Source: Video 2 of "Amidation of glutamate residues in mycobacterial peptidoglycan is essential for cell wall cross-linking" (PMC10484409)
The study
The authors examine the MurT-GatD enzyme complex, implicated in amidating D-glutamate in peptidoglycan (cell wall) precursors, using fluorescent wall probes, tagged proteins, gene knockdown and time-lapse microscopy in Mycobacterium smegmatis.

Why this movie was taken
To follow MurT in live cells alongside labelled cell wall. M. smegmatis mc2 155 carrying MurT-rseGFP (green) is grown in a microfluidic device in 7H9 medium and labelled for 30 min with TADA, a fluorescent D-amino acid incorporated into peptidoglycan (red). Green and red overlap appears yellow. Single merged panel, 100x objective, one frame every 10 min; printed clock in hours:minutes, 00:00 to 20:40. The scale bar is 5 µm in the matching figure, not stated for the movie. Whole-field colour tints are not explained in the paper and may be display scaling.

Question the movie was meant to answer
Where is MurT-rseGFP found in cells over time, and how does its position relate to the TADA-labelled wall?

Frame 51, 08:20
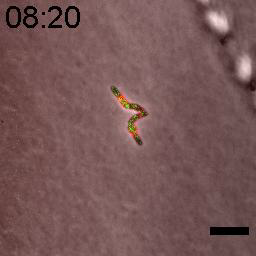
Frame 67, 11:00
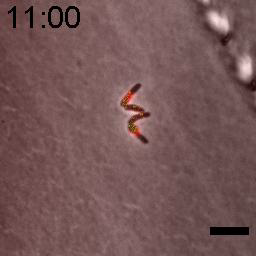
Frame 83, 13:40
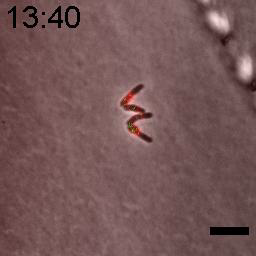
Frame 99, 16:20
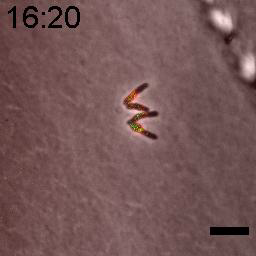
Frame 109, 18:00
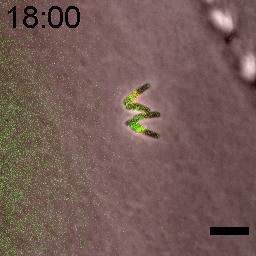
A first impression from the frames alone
Growth seems to move from the original outer poles to the newly formed inner poles. Seen: the unlabelled outer caps reach about 1.3-1.4 µm by 08:20 and about 1.5 µm by 11:00, then gain little. The nub keeps advancing after 08:40, and the vertex tip pushes out from about 14:40. In the last hour both advance against or beyond the drift, while the outer tips do not clearly outpace it. Known: in M. smegmatis the older pole usually grows faster, and a new pole starts slowly. Inference: the original poles may have stalled or stopped receiving wall-building machinery while young poles took over, the reverse of the usual bias. Stalling under stress or adhesion at the outer tips is possible. Advances are close to blur and rely on the 5 µm bar.

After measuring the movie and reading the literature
Original cell ends slowed; some young ends overtook
In two slowly growing mycobacterial families all four original cell ends slowed, and five of seven ends newly made by division later grew faster than them, but only two families were seen and stress from imaging or from this tagged strain cannot be excluded.

What is missing comes first: no movie here separates the tagged strain from the light it received, and none marks the growth machinery. Cause and mechanism are untested.

Mycobacteria lengthen at their tips; the inherited tip normally leads and the tip made at division starts late (established). The reader proposed that this order reverses in Movie S2. After drift correction I measured original caps from the TADA edge and new tips by position.

Across the two MurT-rseGFP movies, 4 of 4 original poles slow, but only 1 of 4 stops. At 14:30-17:50, 5 of 7 new poles are faster than both original poles of their movie: 3 of 3 in S1 and 2 of 4 in S2.

S2 gives mixed support. Its upper original pole stops at a 1.55 µm cap. The lower one keeps growing, 1.42 to 1.84 µm after 11:00, against the reader. The nub rises from 0.09 to 0.15 µm/h and overtakes only after about 14:30; the vertex tip then reaches 0.11-0.18. Two young ends in the upper half barely move. The final hours are too noisy, and sliding could inflate nub and vertex.

S1 is clearer. Its original poles fall from 0.35 and 0.14-0.17 to 0.05 µm/h in open space, while four young tips advance at 0.2-0.4. Tip-only rates agree and reduce an apparent late rebound of one pole from 0.13 to 0.07.

In three untagged control movies, 6 of 6 original poles do not slow, at about 0.5-1.1 µm/h up to 11:00-12:30. They differ in strain and dyes and cover only part of the slowdown period. In a slow knockdown lineage the one original pole measured shows no lasting decline (0.09-0.18) and new poles grow similarly (0.06-0.19). This corrects my first reading and argues that slow growth alone need not invert the poles.

I infer a limited wall supply shared among more tips, from near-linear area growth in S1. Transfer of machinery is speculation.

The paper uses S1 and S2 only for co-localization. Supplementary Fig S1 shows this very movie, with caps and nub visible but unmeasured; Fig 2C shows S1, and Fig 3 pools pole speeds. The nearest papers opened are genetic: loss of LamA and a Wag31 mutant. What remains new is the progressive version without a known polarity mutation, in two lineages, confounded by stress.

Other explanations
1. Ordinary new-end take-off (PMC6978421): fits nub acceleration and late vertex tip, and the bipolar controls. Does not predict slowing of all 4 original poles. Sole explanation 0.15.
2. Light damage or label/GFP burden on all poles: fits the global slowdown and the quiescent S2 upper half. Does not by itself explain why S1 young poles keep 0.2-0.4 µm/h. Root cause about 0.5; untested.
3. Slow growth from impaired MurT-GatD: argued against by S7 as re-measured. Original pole 0.14, 0.09, 0.12, 0.18 µm/h; new poles 0.06-0.19 (four tracked). No consistent young-pole advantage and no progressive old-pole decline. 0.08. A different effect of the MurT fusion or hygromycin/kanamycin stays open.
4. Outer tips adhering or blocked: S1 outer tips lie in open space; in published work obstructing one old pole did not slow it. 0.07.
5. Measurement artefact (drift, edge fading, sliding): tip-only rates in S1 agree; sliding could still inflate S2 nub and vertex. Explains all: 0.08; explains the S2 crossover: 0.3.

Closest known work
Nearest: PMC9678360 (opened, passages). Loss of LamA gives more new-pole and less old-pole growth. Same direction; differs because it is genetic and steady, not progressive.
PMC9878328 (opened, passages). Wag31 K20A is specifically defective in old-pole elongation; also genetic.
PMC6978421 (opened, passages). New poles lag then grow fast; no old-pole decline in the passages read.
Left as new: time-dependent slowing of original poles, with young poles overtaking, in a strain without a known polarity mutation, in two lineages only.
Seen in search, not opened: PMC5596344 (pole dominance through the cell cycle), PMC5784251 (stress reorganises the polar membrane domain), PMC7718758 (light dose slows yeast).

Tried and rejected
Withdrawn: my first statement that the knockdown's new pole grows about twice as fast as its old pole. With drift correction and four new poles it does not hold; late rates are about equal (0.17-0.18), and two tip fits failed. Rejected: septal red as S2 nub mark; cap jumps after 18:10; the S2 upper cap's dip from 1.4 to 1.0 µm at 09:40-10:00, taken as a tracking error while the cell swings over. Not tested: which new pole belongs to which S1 cell, so old and new ends of one cell were not paired. The area count uses one dark threshold and loses overlaps. Control rates use hand-placed landmarks and 2-5 time points each. S7's upper-left original pole was not measured. Five literature searches on pole growth and stress, plus one on phototoxicity, found no time-dependent match.

